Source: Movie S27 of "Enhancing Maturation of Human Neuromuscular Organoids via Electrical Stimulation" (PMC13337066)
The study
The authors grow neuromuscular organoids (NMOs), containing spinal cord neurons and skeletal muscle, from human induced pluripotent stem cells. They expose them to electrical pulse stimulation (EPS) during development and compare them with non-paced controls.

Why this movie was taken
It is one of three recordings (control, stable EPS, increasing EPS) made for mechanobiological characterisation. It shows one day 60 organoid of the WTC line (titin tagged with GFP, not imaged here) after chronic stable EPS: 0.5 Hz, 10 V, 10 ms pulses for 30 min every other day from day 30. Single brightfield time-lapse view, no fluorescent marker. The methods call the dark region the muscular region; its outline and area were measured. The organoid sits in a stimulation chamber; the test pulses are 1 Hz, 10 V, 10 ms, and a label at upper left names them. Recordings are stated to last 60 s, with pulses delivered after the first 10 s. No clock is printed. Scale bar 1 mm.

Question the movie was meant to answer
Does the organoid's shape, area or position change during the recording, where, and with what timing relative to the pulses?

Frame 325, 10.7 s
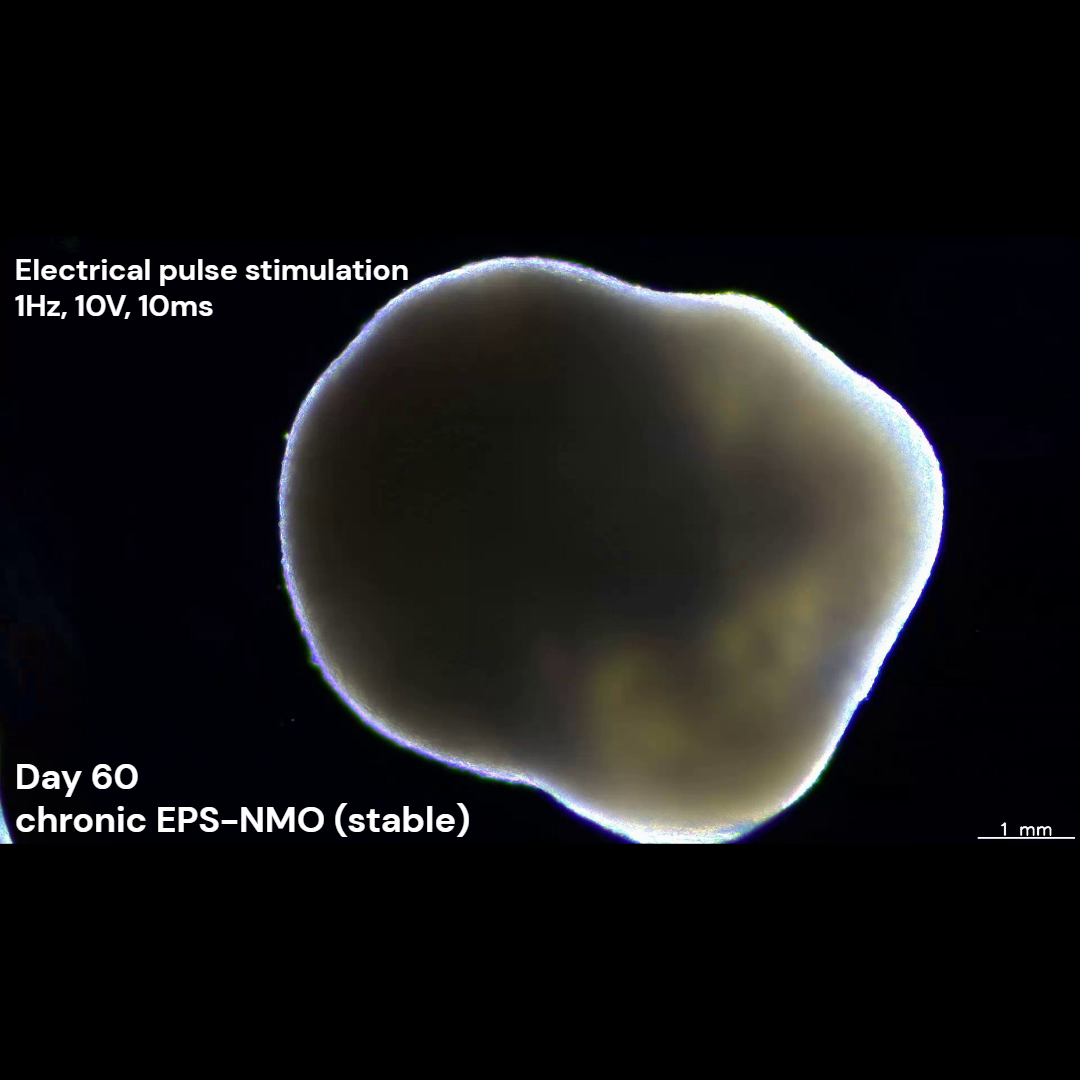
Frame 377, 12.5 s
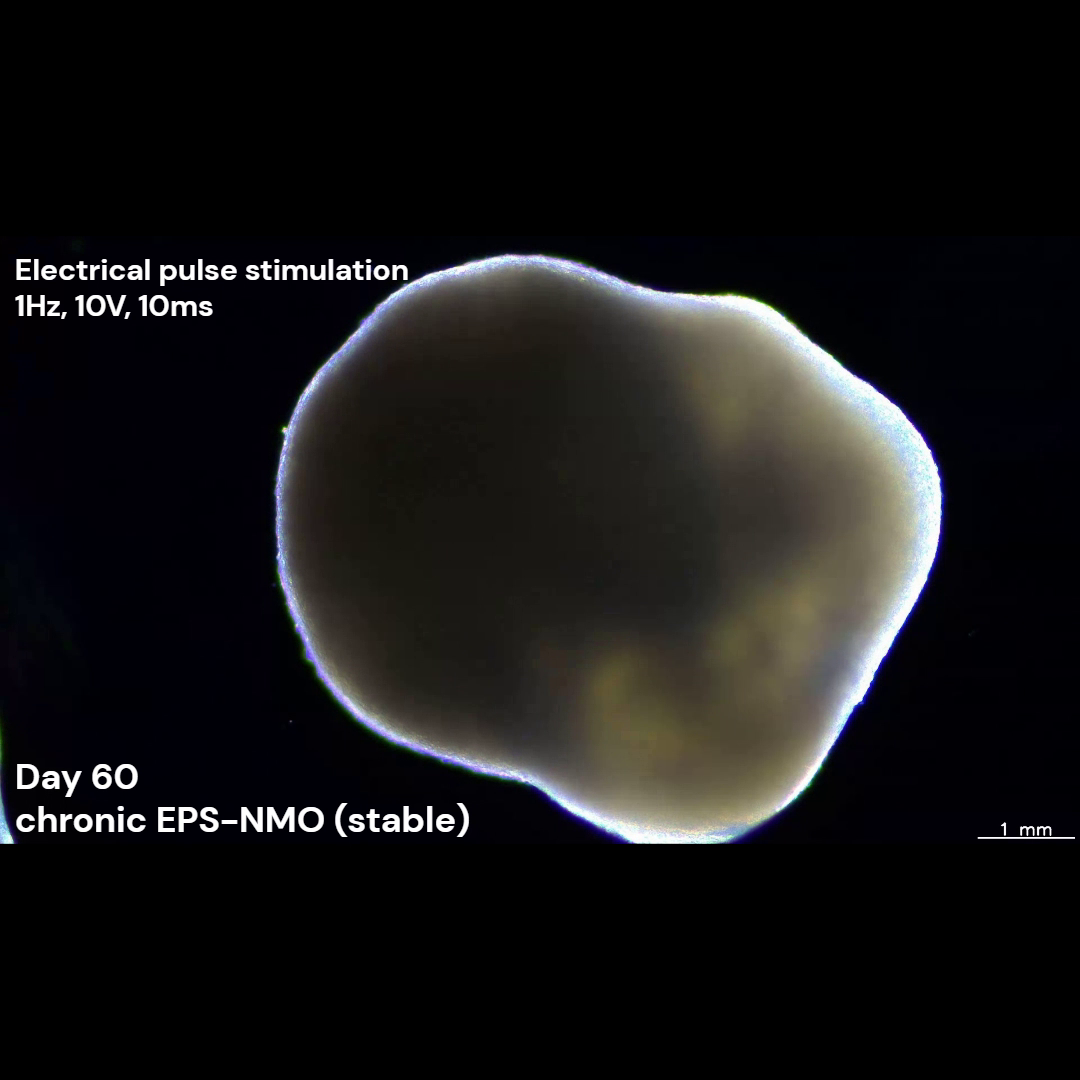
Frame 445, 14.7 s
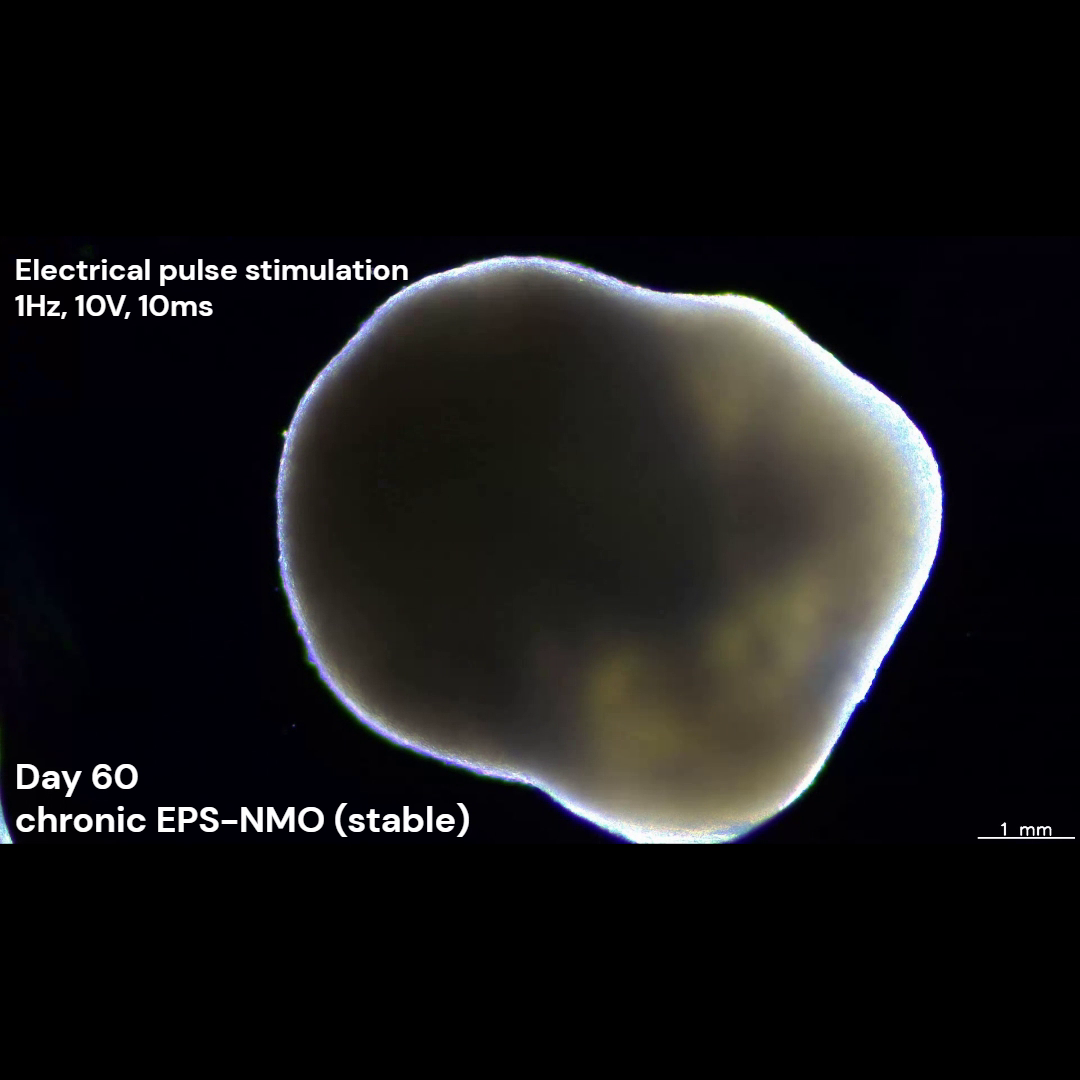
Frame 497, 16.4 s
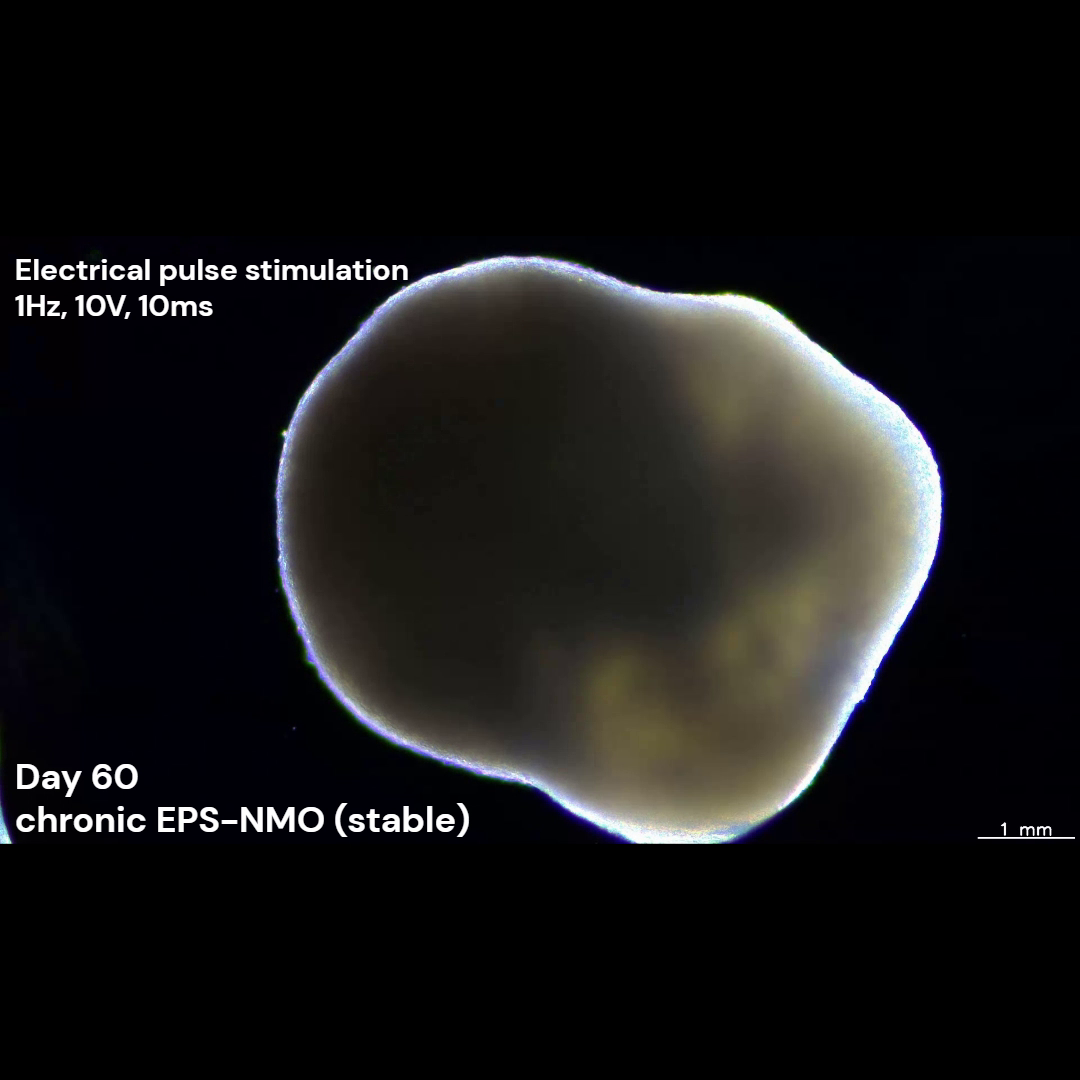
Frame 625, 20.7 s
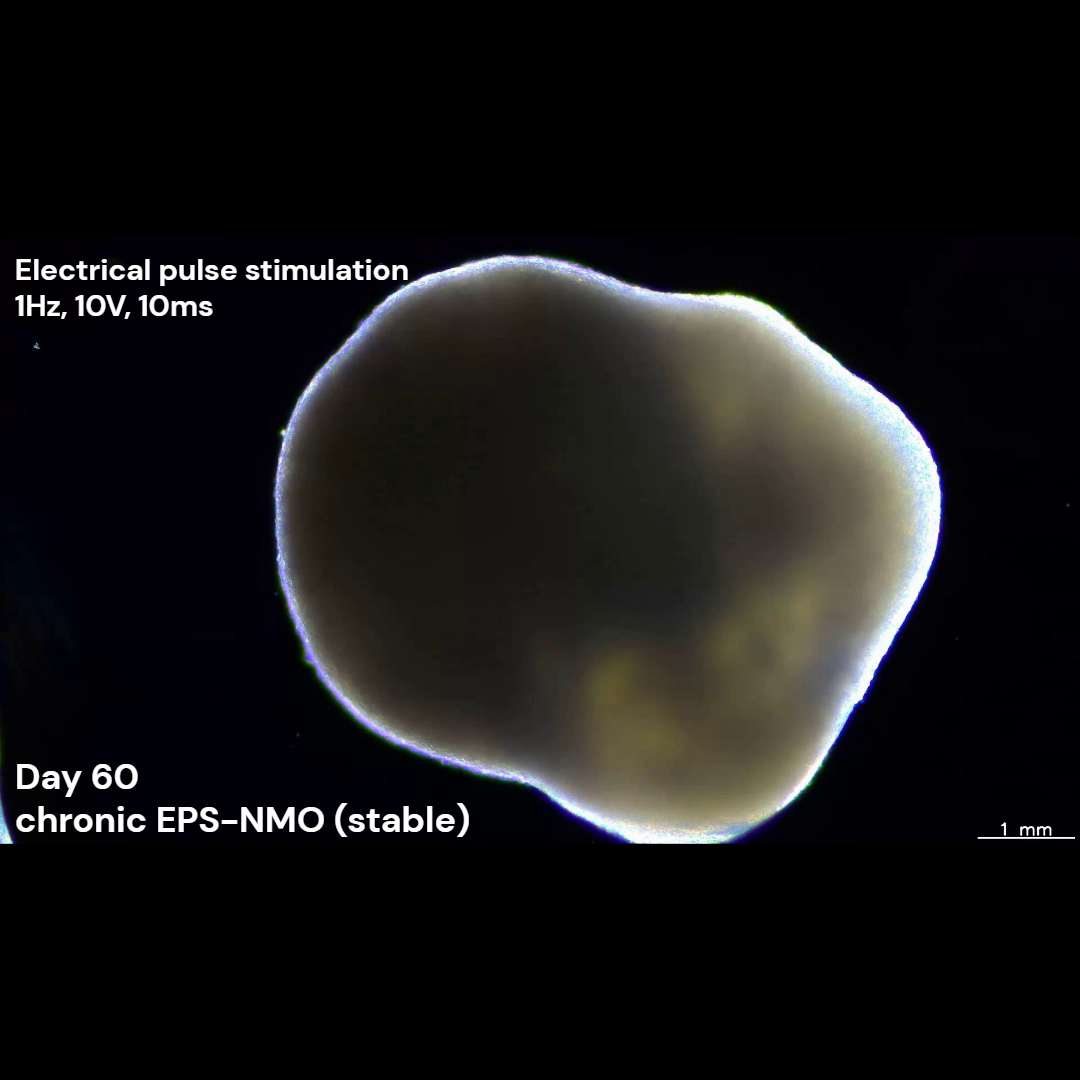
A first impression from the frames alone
Each pulse makes the muscular side bulge outward and the projected area grow, rather than making the organoid shrink. At each pulse the muscular margin moves outward about 20 to 35 µm, two to four times as far as the paler side follows. The body widens 15 to 25 µm and its visible outline grows about 0.2% (about 0.5% at the first). A contracting tissue seen in projection is usually expected to shorten. Muscle keeps its volume, so growth in the plane implies shortening along the optical axis, or along fibres running across the body that squeeze this margin out, or else an out-of-plane tilt. An area or shortening score that assumes inward motion would give this organoid the wrong sign. The fibre geometry is inferred, because the tissue is opaque, and the control and increasing-EPS bodies also shift the same way in view, which leaves a field-directed push open.

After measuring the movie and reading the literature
Paced muscle organoid widens instead of shrinking
In one human nerve-and-muscle organoid, each of 48 measured electrical pulses shifts the body sideways and makes its visible outline slightly larger, but of the two organoids filmed the same way one grew only unsteadily and one shrank, and a single view cannot say whether the tissue really spreads or merely tilts.

What could not be tested comes first: there is no side view, fibre map, fixed or myosin-blocked organoid or rotated organoid, and the paper's figure images could not be opened. The mechanism is therefore inferred.

Seen in this one organoid, dark and muscular on its left, paler on its right: the outline is almost still before pulses (area sd 0.007%). At the first pulse the muscular margin goes outward 57 µm, the pale margin follows inward 24 µm, the body is about 33 µm wider and visible area rises 0.47%. Each of 48 later pulses repeats it smaller: left 22 µm, right 10 µm, width +13 µm, area +0.15%, same sign 48/48. Three brightness thresholds agree. The bottom is cropped, but fitted vertical movement per pulse is nearly zero and the strain sum is positive. The observation stands.

The reading needs narrowing. The unequal margins are mostly a leftward shift of the body by about 1.5 px; around that shift both ends widen about equally. Debris on either side also moves left, by varying amounts. 'The muscular side bulges' cannot be told from a shift plus stretch, or a roll. The dark-region area gives no firm support: -0.03 to +0.38% per pulse depending on threshold.

Comparisons go partly against the claim. Steady growth is 1 of 3 matched movies. The increasing-EPS organoid grows at the first pulse but later in only 70% of detected pulses, and its dark region shrinks per pulse. The control shrinks in 29/29 detected pulses. In S11 the muscular margin moves inward 3.8 px. One organoid per condition allows no statement about training.

A field or bath push is not excluded: S27 and S11 shift left, and at the first S11 pulse the neighbouring organoid did too. Against it, S28 moves mainly downward, its neighbour's edge moves right, and S26 debris ignores later pulses. Movement persists under the curare label, which the paper takes as direct muscle excitation.

Best explanation: evoked contraction moves and reshapes a free body whose projection happens to widen here; in-plane spread and tilt are unseparated.

The paper already measures area change as strain from the maximum and minimum of the first peak. The passages read do not discuss sign, but S21c may show it. Such a score is not reversed by growth; it would only pool growth with shrinkage. Constant-volume muscle bulging is established (PMC4974924). What is left is a small new example and a measurement caution.

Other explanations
(a) Tilt, roll or lift with no net in-plane strain (counted inside the 80%; roughly half of it). For: large whole-body shift, cropped single view. Against: strain is mostly along x, so not a uniform magnification. Not excluded. (b) Field- or bath-driven push, about 13%. For: S27 and S11 shift left; at the first S11 pulse left margin, right margin and the neighbouring organoid all moved left (-2.97, -3.89, -2.60 px; the neighbour's pre-pulse sd was 1.15 px); all three fitted bodies have a leftward component; S27 debris moves left on both sides. Against: S28 moves mainly down (+3.6 px y, -0.9 px x) and its neighbour's right edge moves right, +0.85 px; S26 debris shows no pulse-locked x motion (0.00-0.08 px), though it moved up to -1.7 px at the first pulse. Training pulses are bipolar per the paper; test-pulse polarity was not found. (c) Camera or stage jerk, about 3%: cannot change width, and debris amplitudes differ; overlaid text is no reference. (d) Crop, label or brightness, about 4%: sectors excluded and three thresholds agree; for S26 the upper crop could account for roughly a quarter of the first-pulse loss (estimate), while fitted strain is also negative (R2 0.58-0.65).

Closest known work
PMC13337066 (source, passages opened): same recordings, area change used as contraction strength; sign and direction not discussed in the text read. Nearest outside paper opened: PMC4974924: human tibialis anterior stays isovolumetric, shortens and bulges centrally; same principle, but whole human muscle in 3D ultrasound. What is left as new: one organoid whose outline grows at 48/48 pulses, and unlike signs among three matched organoids. PMC12752671 (passages opened): electrically paced human muscle organoids scored by displacement/length; no area growth in the passages read. PMC5999145 (abstract only): twitch measured by radial displacement at near-constant volume. PMC7689187, PMC4195266 (abstracts only): transverse expansion at constant volume.

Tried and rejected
Camera shake. Lower-edge crop as source of S27 growth. Brightness threshold. Common field direction: weakened by S28, not excluded. Dark-region thresholding: not robust and partly contrary: S27 -0.03 to +0.38%, S26 -0.28±0.26 to +0.03% per pulse (first 1.2 s negative), S28 -0.14 to -0.25% per pulse although its outline grew at the first pulse. S13 as field-free test of sign: only a margin close-up. Corner-piece registration failed with a software error, so S27 has no verified stationary chamber feature. Automatic pulse detection caught 29-30 of about 50 pulses in S26 and S28; 29 and 22 of 120 angles were excluded there.

